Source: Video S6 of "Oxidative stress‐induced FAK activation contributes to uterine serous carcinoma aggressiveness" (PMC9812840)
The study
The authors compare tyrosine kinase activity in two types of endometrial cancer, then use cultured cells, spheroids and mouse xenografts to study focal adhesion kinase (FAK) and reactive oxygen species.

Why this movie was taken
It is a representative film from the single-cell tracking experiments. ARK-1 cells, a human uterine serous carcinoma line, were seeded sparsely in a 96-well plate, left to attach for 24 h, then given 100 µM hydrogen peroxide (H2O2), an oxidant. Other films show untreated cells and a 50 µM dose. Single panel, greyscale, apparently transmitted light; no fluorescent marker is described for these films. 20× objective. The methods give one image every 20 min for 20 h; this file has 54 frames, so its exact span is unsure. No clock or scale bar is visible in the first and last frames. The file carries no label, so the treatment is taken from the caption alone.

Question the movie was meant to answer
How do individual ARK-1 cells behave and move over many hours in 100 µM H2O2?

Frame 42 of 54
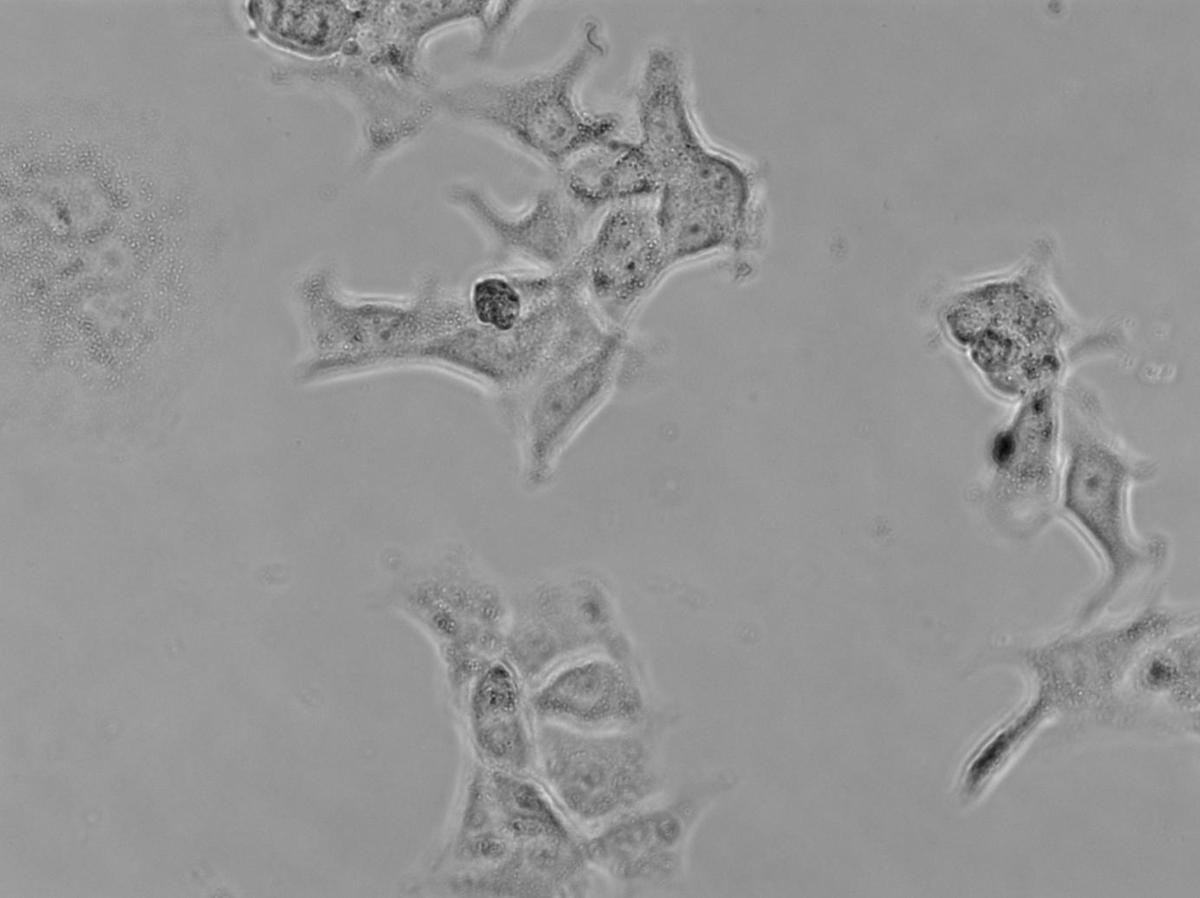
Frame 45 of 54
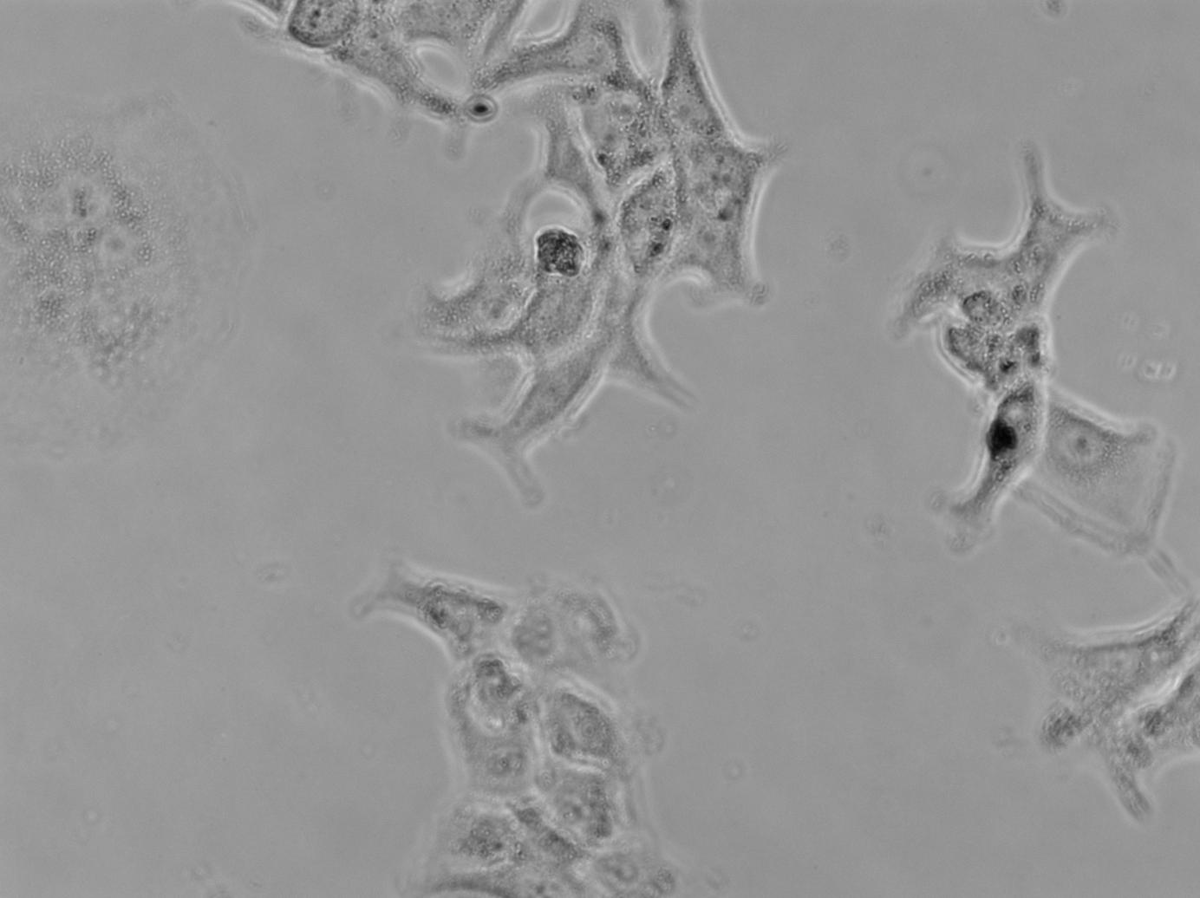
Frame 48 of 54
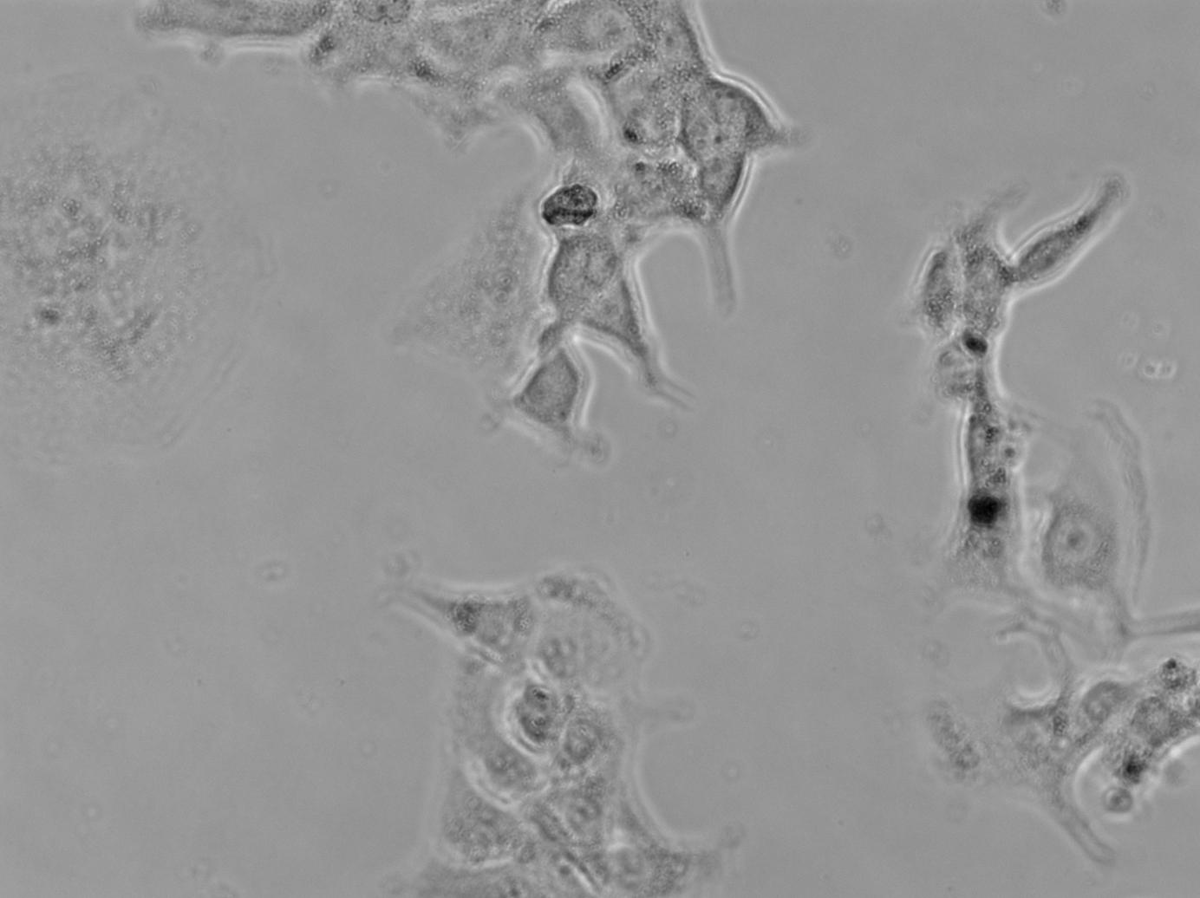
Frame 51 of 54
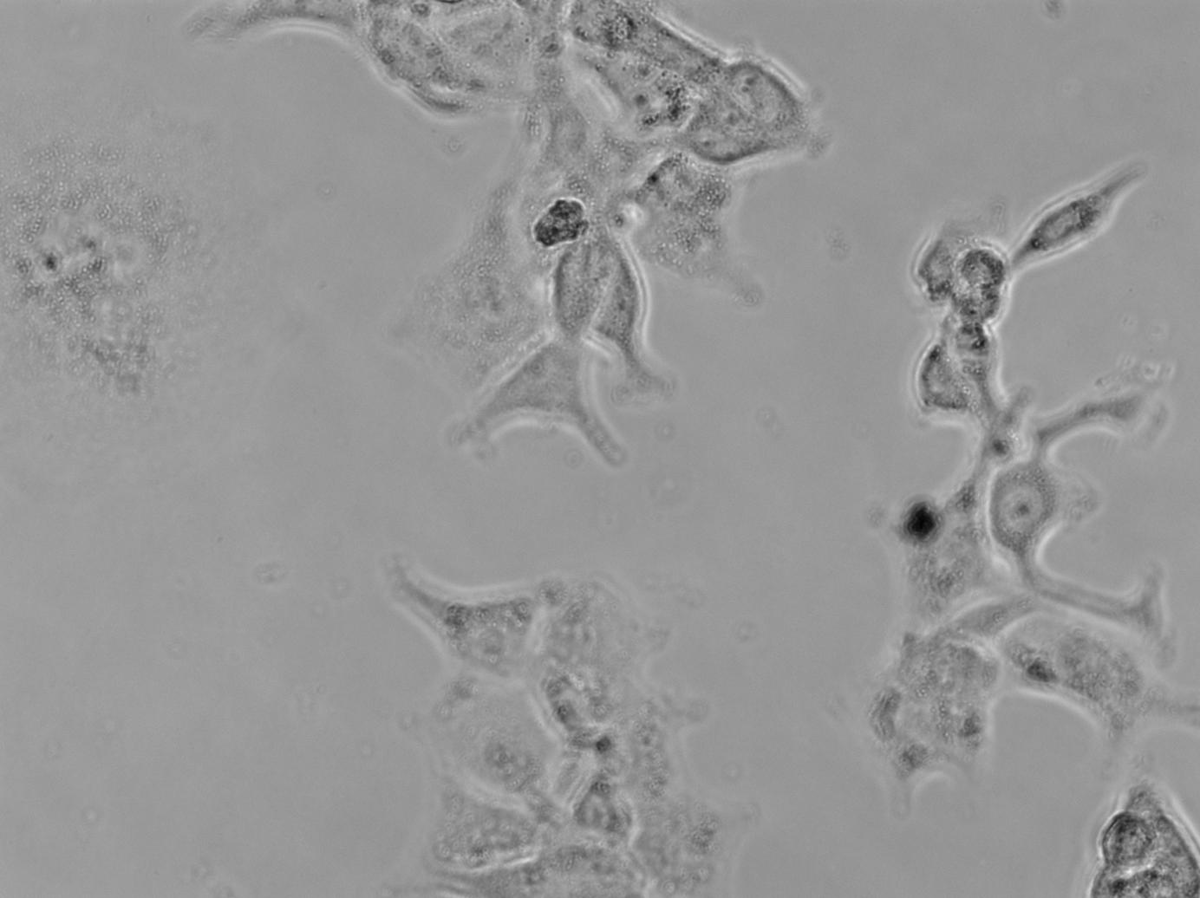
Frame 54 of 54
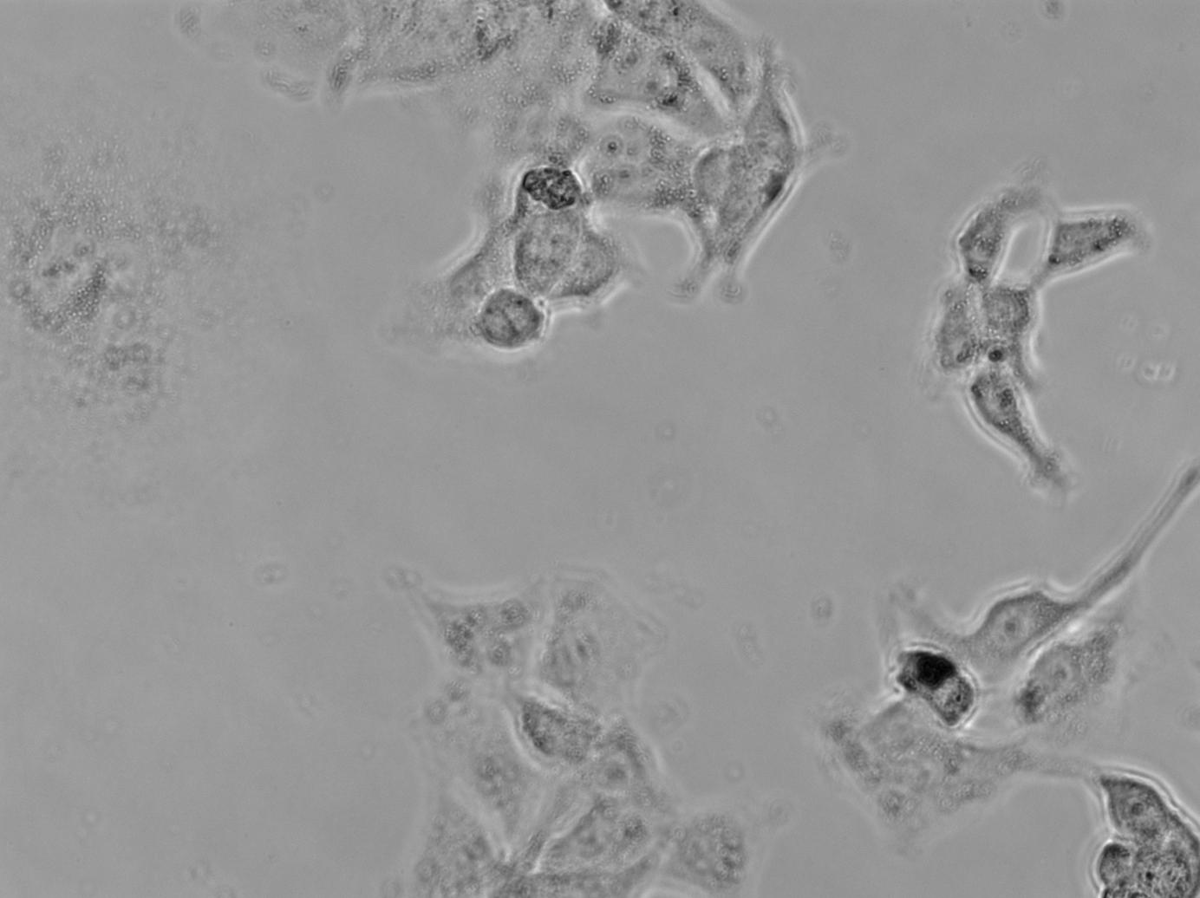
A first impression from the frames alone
One cell switches between a broad fan and a narrow spindle or branched shape almost every image. Frames: fan at 45, spindle at 46-47, fan at 48, collapsed with arms at 49, wider at 50, collapsed at 51, fan at 52, spindle with a long tail at 54. The same-looking cell also turned its lamella to the opposite side between 17 and 20. This looks like a repeated protrusion-contraction cycle, not one change of direction. Inference: alternating Rac-type spreading and RhoA/myosin contraction, with adhesions held at the arm tips. One image per about 20 min may undersample it, so the true period could be shorter.

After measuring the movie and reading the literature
Cancer cell repeatedly spreads wide then shrinks narrow
One cancer cell in peroxide repeatedly spread into a broad sheet and collapsed into a narrow or many-armed shape, at irregular intervals, and by eye one untreated cell did much the same, so no link to peroxide is shown.

What could not be tested comes first. No rate of shape switching was measured across conditions, images are nominally 20 min apart, and there is no actin, adhesion or Rho-family marker. Cause and mechanism are therefore open.

What is seen is one cell. In Video S6 it is a broad sheet at frame 45, a spindle at 46-47, a fan at 48, many-armed at 49-51, a fan at 52 and a tailed spindle at 53-54. By hand tracing, 4 of 11 steps change its area at least 1.5-fold, including a fall from about 16,300 to 7,900 px and a rise from about 6,100 to 19,500 px. The rise is an upper bound because a faint sheet at frame 47 was left out. "Almost every image" is too strong: fan and non-fan swapped in 5 of 9 steps over frames 45-54. A matching cell behaves alike at frames 13-35, but it leaves view at about 36-38, so identity is inferred.

"Cycle" is not supported. Ten fan-to-fan intervals range from 2 to 8 images, and the runs test gives P = 0.15. My labels were not blind, and a faster rhythm could be missed.

A peroxide link is not shown, and the controls point both ways. One untreated cell in S1 passes, by eye, through spindle, armed and broad shapes in frames 7-20. One traced untreated cell in S4 turns its fan but keeps its area, with 0 of 10 steps reaching 1.5-fold and CV 0.09 against 0.32. That second comparison favours an effect, but rests on one cell each, both picked for being conspicuous. My automatic whole-field measure failed its check, scoring the nearly still defactinib film as the most changeable.

The proposed Rac-type spreading and RhoA/myosin contraction is plausible, matching sensor work in A431 cells. The nearest known case I opened is the random, continually extending and retracting state of melanoma cells; CHO-K1 cells are similar. In PtK1 cells peroxide made protrusions wider and more persistent, at a higher dose. Neighbour contacts may also hold the arms.

In Fig. 5, the supplement text and the passages read, the source paper reports tracks, distance, velocity and fixed-cell staining, not shape over time; Fig. 3 was not opened. What remains new is a description of a familiar behaviour in one ARK-1 cell. Blinded traces of many cells in S1, S4, S5 and S6 would be the next test.

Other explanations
1. A regular cycle. For: fans recur. Against: intervals of 2-8 frames, P = 0.15, 1 cell. A true period shorter than the nominal 20 min spacing cannot be excluded. About 7%.
2. Peroxide raises the switching, for example through FAK. For: more active FAK and faster cells reported with H2O2; the traced peroxide cell varies more than the traced S4 cell (4 of 11 against 0 of 10 steps). Against: similar switching by eye in 1 untreated S1 cell; H2O2 made protrusions wider and more persistent in PtK1 cells (PMC3410878), though at 500 uM for 45 min. Untested; about 15%, compatible with the main explanation.
3. Contact with neighbours sets where arms are held. The cell lies against the chain or cluster in many frames. About 40% as a contributor; untested.
4. Focus change or tracing error. Against: nucleus and nucleolus stay recognisable and the large steps exceed jitter. Thin sheets can fade, notably at 47. Under 5% as the whole explanation.
5. Different cells confused: under 5% for 43-54, perhaps 25% for joining 13-35 to 39-54.

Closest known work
Nearest: PMC5436877 (opened, passages): melanoma cells classed as persistent, random or oscillatory; random cells continually extend and retract protrusions. Same: irregular repeated spreading and retraction. Differs: fibronectin-coated post arrays, PI3K reporter, no peroxide.
PMC10014943 (opened, passages): CHO-K1 cells with marked protrusion and retraction, modelled as Rac-Rho-paxillin mixed-mode oscillations. Differs: cell type, no peroxide.
PMC10724141 (opened, passages): Rac then Rho in A431 protrusion-retraction cycles; local edge cycles, not whole-cell shape.
PMC3410878 (opened, passages): H2O2 gives wider, more persistent protrusions in PtK1 cells; opposite tendency, higher dose, shorter time.
PMC3914813 (abstract only): lamellipodia repeatedly appear and retract in all directions.
Left as new: only a description of this behaviour in one ARK-1 cell, for which my searches found no report.

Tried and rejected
Whole-field mask overlap between consecutive frames (a check gave no output): medians 0.78 (100 uM), 0.88 (control S4), 0.74 (control S1), 0.89 (50 uM), 0.85 (PF-573228), 0.66 (defactinib). Rejected as evidence either way: defactinib cells look nearly still in sampled frames yet score lowest. For what it is worth it gives no consistent peroxide order, the two controls falling on either side of 100 uM.
Periodicity: not significant (P = 0.15), on a small non-blind series; it cannot prove absence.
Not run: traces of the S1 control cell or of any S5, S2 or S3 cell; independent or blinded tracing.

